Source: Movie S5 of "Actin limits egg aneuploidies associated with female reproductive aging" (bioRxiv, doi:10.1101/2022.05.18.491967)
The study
The authors work with mouse eggs arrested in metaphase II and ask whether the actin cytoskeleton matters for how sister chromatids behave when cohesion, the protein linkage between them, is reduced. Rec8 is a subunit of the cohesin complexes that link sister centromeres. They lower it with TRIM-Away: the egg expresses TRIM21 and is injected with Rec8 antibody, which sends Rec8 for degradation.

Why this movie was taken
It is a solvent control (DMSO, no actin drug) for eggs treated with an actin-disrupting drug. The egg is from a young mouse and received diluted Rec8 antiserum, so that Rec8 is only partially degraded. Chromosomes are labelled with H2B-mRFP (magenta); the grey background is not identified by a label. Single panel, live confocal imaging at 37 °C; stacks of about 40 µm at 1.5 µm steps were acquired every 5 min. The printed clock runs from 0 to 180 min over 37 frames. Scale bar 10 µm. The spindle is not labelled.

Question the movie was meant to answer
How do the arrangement and positions of the chromosomes and chromatids behave over three hours in a control egg with partially degraded Rec8?

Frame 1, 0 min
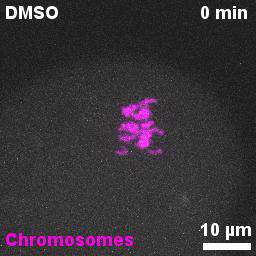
A mouse egg in metaphase II normally waits for fertilisation with 20 chromosomes, each a pair of sister chromatids, aligned at the equator of its spindle. Microtubules attached to the kinetochores pull sisters toward opposite poles, while Rec8-containing cohesin at the centromeres resists. This balance holds the plate together until fertilisation triggers separase to cut Rec8. Here TRIM-Away has removed part of the Rec8 artificially, weakening the linkage much as cohesin loss does in ageing eggs. The wider study asks whether actin influences what loosely held or freed chromatids then do; this DMSO egg, with actin undisturbed, supplies the baseline.

The egg already seems to have lost the compact plate. H2B-mRFP marks a loose array about 12 µm long and up to 10 µm across, with many rod-like bodies lying roughly parallel, probably along the unlabelled spindle's axis. At one end of the array, two slender bodies lie about 7 µm apart with a clear gap between them, as expected of sisters that have come apart, although one frame cannot prove they were partners. Thicker central masses may be chromosomes still paired, or overlapping chromatids. Cohesion has therefore probably failed for some pairs, without a clean anaphase-like split into two sets.

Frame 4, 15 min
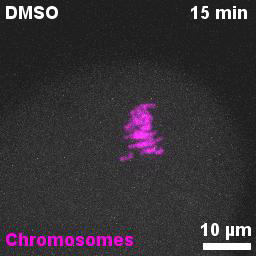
The chromosomes are moving back and forth along the probable spindle axis rather than separating steadily toward the poles. At 5 min a small body, probably a lone chromatid, stood about 3 µm outside the array; by 10 min it was no longer distinct, having either returned or become hidden by overlap or a change in focus. Meanwhile the two loose columns of the array drew together, and by 15 min H2B-mRFP shows a narrower central mass crossed by slender parallel rods.

Kinetochores switching between shrinking and growing microtubules, together with outward-pushing forces on the arms, could produce such movements in both paired chromosomes and free chromatids. Closing up is unlikely to mean that cohesion has been restored, since lost Rec8 linkage is not known to be rebuilt at this stage. Some pairs may simply have been stretched while still linked, and a slight turn of the spindle could exaggerate the narrowing. One slender body remains detached at the array's end, so at least some scatter persists.

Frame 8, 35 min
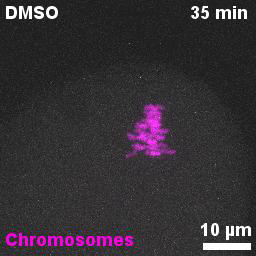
The loosened array holds its ground: over 20 minutes its edge chromosomes or chromatids shift by a micrometre or two, with no sustained poleward movement. At 20 min a small body stands apart on one flank, then lies against the central mass by 25 min. At the array's end, the slender body that looked detached turns between frames and now reaches the mass, at least in projection. Across from it, a rod reaches out about 4 µm at 25 min and then draws partly back. Overall the array remains about 11 µm long and 10 µm wide.

Remaining Rec8 probably still holds many pairs under tension, while freed chromatids could be kept near the equator by outward forces on their arms or by attachments to both poles. Flanking rods still protrude from the denser core, so some scatter persists. The lack of a clean two-way split fits an egg still arrested in metaphase II, with separase inactive.

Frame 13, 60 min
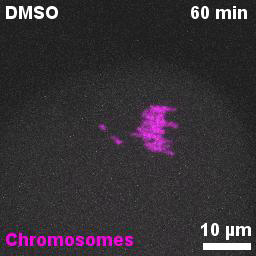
The egg now loses two bodies, probably single chromatids, from the array toward the same side, so whatever kept them near the equator no longer does. A small one clears the flank by 40 min, travels from about 6 to 11 µm from the array's middle by 50 min, at roughly 0.4 to 0.5 µm per minute, then nearly stops. This move-then-stall suggests that kinetochore microtubules reeled it in and that it has reached the region of the unlabelled spindle pole. The slender body at the array's end swings across the presumed spindle axis, detaches by 50 min as a rod about 4 µm long, then turns toward the first and lies about 8 µm out, consistent with pulling toward that same pole. It carries about half as much H2B signal again as the first body.

Local loss of Rec8 linkage would let one-sided attachments win in this way. No matching bodies leave the opposite side; only rods protrude there, so any sisters may still be within the array. Whole chromosomes losing proper attachment remain possible. Most chromosomes stay together, which fits partial cohesion loss rather than anaphase.

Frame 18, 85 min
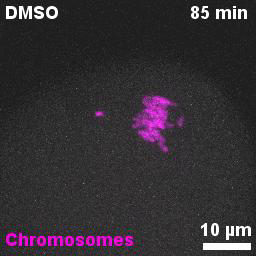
The egg now loses a body toward the opposite side too, while one of the two earlier escapees probably travels back. Those two meet by 70 min about 11 µm from the array's middle, supporting the idea that microtubules drew both to one pole. By 80 min only one compact body remains there, and a fainter one lies roughly 6 µm from the middle; by 85 min it has merged with the array or left focus. The H2B signal at the pole falls by about a third as the fainter body appears, and what remains matches the slender escapee, so the small first escapee is probably the one that returned, at nearly 1 µm per minute. Such a return suggests a chromatid gaining a new attachment, or being carried outward along microtubules by plus-end motors. A fresh chromatid leaving the array is less likely, because it would not explain the loss of signal at the pole.

On the other flank, a protruding rod gives way to a separate faint body by 70 min, which then hovers about 6 µm out without reaching a pole. It is about as bright as the small escapee, so it could be its sister, though brightness cannot prove that. Bodies on both sides now make the scatter widest, about 20 µm end to end at 75 to 80 min. Most chromosomes stay in the array, so scattering remains piecemeal and partly reversible, unlike anaphase.

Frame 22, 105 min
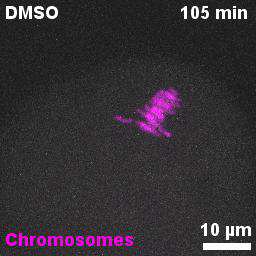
The last body at the presumed pole, probably the slender escapee, now travels back toward the equator, so its stay there was not a final separation. Still 11 to 12 µm from the array's middle at 90 min, it approaches steadily to about 8 µm by 105 min, and its inner tip almost meets the array's end. It moves more than 4 µm through the egg while the array barely comes toward it, so this is the body's own transport. It also changes from a compact spot to a bent, then slender rod 4 to 5 µm long pointing at the array, much the length it had when it first detached. It may have turned from an end-on view, or microtubules may be drawing it out lengthwise. A new kinetochore attachment to the other pole, or plus-end motors carrying it along microtubules, would explain the return.

On the opposite flank, the faint body touches the array by 90 min and is no longer distinct by 95 min, so it has probably rejoined too. The array and its rods tilt together, probably because the spindle turns, and the mass looks narrower. One rod still juts from its end. This gathering suggests active congression, not restored cohesion.

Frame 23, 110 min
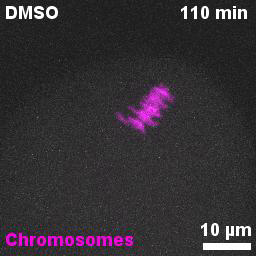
The chromatid returning from the presumed pole has come within reach of the plate, but this time chiefly because the plate comes to it. Its centre goes from about 8 to 6 µm from the array's middle, and its inner tip now touches or overlaps the array's end, at least in projection. The main mass shifts almost 2 µm toward the rod while the rod's centre hardly moves in the egg, so movement of the plate or spindle accounts for most of this step. The rod has also straightened and swung parallel to its neighbours, as expected if it is now held along the same spindle axis.

On the opposite flank, the rod jutting from the array's end shortens its reach, probably drawn inward or tilted by changing kinetochore pull. The array now resembles a metaphase plate about 10–11 µm long, with rods protruding from both flanks. Congression therefore appears to be prevailing for now, although H2B-mRFP cannot show whether the sisters remain linked.

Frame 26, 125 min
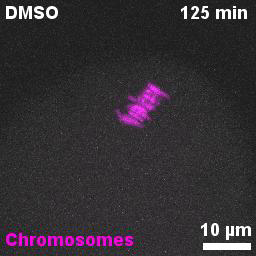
The egg gathers its last visible stray into the plate, so every distinguishable body is back in the equatorial region. The returning rod overlaps the array's end by 115 min and by 120 min can no longer be told apart; at 125 min only a slender, bent tip projects there. As before, that tip barely moves in the egg while the main mass shifts nearly 2 µm toward it, so movement of the spindle or plate probably contributes as well as the rod's own transport.

At the array's other end, a rod begins to project toward the opposite pole, clear by 120 min and still 2–3 µm beyond its neighbours at 125 min. It stays joined, as expected of a stretched pair or a chromatid pulled more strongly from one side. Kinetochore pulling therefore probably continues within a plate about 11 µm long. Alignment does not show that sisters are linked: single chromatids attached to both poles could also sit here. In metaphase II mouse eggs more than a fifth of kinetochore attachments are merotelic or lateral (PMC6680117), so such holds are plausible.

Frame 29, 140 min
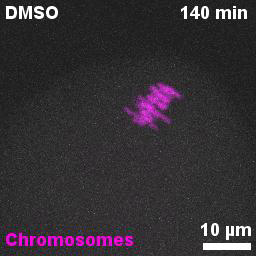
The egg has not settled into a tight metaphase plate: kinetochore pulling is teasing rods out from both flanks again, although no body escapes. At 130 min a small body stands just off one flank, separated from the core by about a micrometre. By 135 min several short rods project there, while two slender ones reach the other way near one end of the array. By 140 min most of the first flank has drawn back in, but the opposing rods persist, one reaching roughly 3 µm beyond the core.

Each excursion is short and the flanks do not change together, which suggests individual chromosomes or chromatids oscillating under their own attachments. Synchronous anaphase would instead split the array in two. Residual Rec8 or attachments to both poles could limit these movements. Small tilts or focus changes may exaggerate some of them.

The whole array also drifts about 2 µm through the egg, probably carried by the spindle, so earlier congression looks like a dynamic balance rather than stable alignment.

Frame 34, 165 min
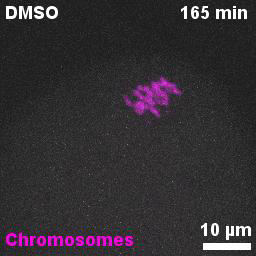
The egg still holds its chromosomes at the equator after nearly three hours, but as a loosely tethered crowd rather than a tight plate. The longer of the two rods that projected from one flank at 140 min is drawn in by 145 min, while a rod on the opposite flank, at one end of the array, shortens and then extends again by 150 min. Such unsynchronised reversals fit each kinetochore changing its pull independently.

The shorter flank rod stays out through 155 min; at 160 min two faint bodies lie just off that flank, roughly 1–2 µm from the core, one where the rod's tip had been. By 165 min only a very faint trace remains there and a stubby rod projects nearby, so these could be brief detachments or bodies slipping in and out of focus. None makes a clear run to a pole.

The array keeps its length of about 11 µm, but it tilts and shifts almost 2 µm, probably with the spindle. By 165 min its core shows more gaps between bodies. Looser packing is one reading, but the tilt could expose existing gaps, and the total H2B signal has fallen by about a fifth since 140 min, so some chromosomes may be imaged less well or lie outside the imaged depth.

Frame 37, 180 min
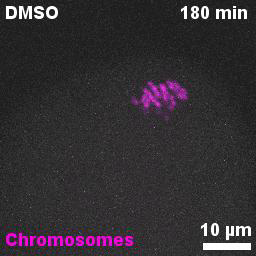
The egg ends three hours with its chromosomes still held around the equator, now combed into slender parallel rods with clear gaps between them. The gaps sharpen as the array turns and drifts about 2 µm, probably with its spindle. The shared alignment implies that microtubules still hold most bodies along one axis, and rods may be single chromatids or stretched pairs. Looser packing could open the gaps, but the turn gives a new view, and the H2B signal keeps falling, by almost a fifth since 165 min, so chromosomes missing from the image could also leave gaps.

Small excursions continue. A faint body stands about 3 µm off one flank at 175 min, with a fainter smear closer in; at 180 min one faint body lies about 2 µm out, either the first drawn back or the nearer one. At one end, a rod becomes compact, or turns end-on, and sits across a narrow gap from the core.

With actin undisturbed, this egg therefore scatters chromatids in a limited, often reversible way. Residual Rec8 and opposing attachments probably restrain them, and actin may help: in other eggs with degraded Rec8, disrupting actin speeds scattering (PMC12618256). No anaphase-like split appears.

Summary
In a metaphase II egg, kinetochore microtubules pull sister chromatids apart while Rec8-containing cohesin resists, so lowering Rec8 weakens that balance. This egg begins (0 min) with a loose array about 12 µm long, including two slender bodies already 7 µm apart. Through 35 min its edge bodies shift back and forth by only a few micrometres. By 60 min two bodies, probably single chromatids, have gone toward the same presumed pole, and they meet about 11 µm from the array's middle by 70 min. The fainter, first one probably returns by about 85 min. The brighter, slender one stays about 11 to 12 µm out until 90 min, then travels back as a rod, nears the array by 105 min and merges with it by 120 min, the plate itself shifting to meet it. A faint body that left the opposite flank by 70 min also disappears into the array by 95 min. From 130 to 180 min, rods and small bodies leave the flanks briefly, and the core ends as separated parallel rods, in a fading H2B signal. Most bodies stay near the equator, probably through residual Rec8 and opposing attachments, perhaps helped by actin.

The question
The movie answers this partly. The chromosomes and chromatids keep a loose equatorial array for three hours; a few stray, and the clearest excursions reverse. Scatter is widest at 75 to 80 min, about 20 µm end to end with bodies on both sides; the 60 and 85 min frames show it just before and after, 105 min shows a stray returning, 140 min shows gathered chromosomes with protruding rods, and 180 min shows separated rods with small outliers. No two-way, anaphase-like split appears. The movie cannot show which bodies are single chromatids, which were sisters, or how they are attached, because kinetochores and spindle are unlabelled and bodies overlap. Total H2B signal falls by about a third between 140 and 180 min, so the late gaps may partly reflect chromosomes imaged poorly or lost from the imaged depth. It also cannot show what actin contributes: that needs the drug-treated eggs and several eggs per condition.

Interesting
1. A body near the presumed pole returns to the array after about 25 minutes there (65 to 90 min), becoming a compact spot and then a rod again. It may have gained a new attachment or been carried by plus-end motors; it moves over 4 µm itself, and the plate's shift then closes much of the remaining gap. I am confident of the return, fairly confident that it is the slender escapee (its brightness and length match), less so of the cause. Test: track labelled kinetochores and microtubules, and inhibit CENP-E.

2. Both bodies that stray farthest go to the same side by 60 min, with no separate partners opposite then. By 70 min one body as bright as the small escapee stands off the opposite flank, but only about 6 µm out. The poles may pull unequally, or this may be chance; confidence is low with so few bodies. Test: label sister centromeres and score escape direction against each pole's position, relative to the cortex, in many eggs.

3. The rods turn by roughly 60° between 0 and 180 min, mostly after 60 min, while the array drifts about 8 µm, nearing the visible egg edge, and the egg's outline hardly moves after 30 min. The spindle may rotate inside the egg, or the whole egg may roll; arrested mouse eggs normally keep the spindle parallel to the cortex (PMC8448345). The turn is clear, its cause is not. Test: label tubulin and cortex with surface landmarks, and compare eggs with intact Rec8.

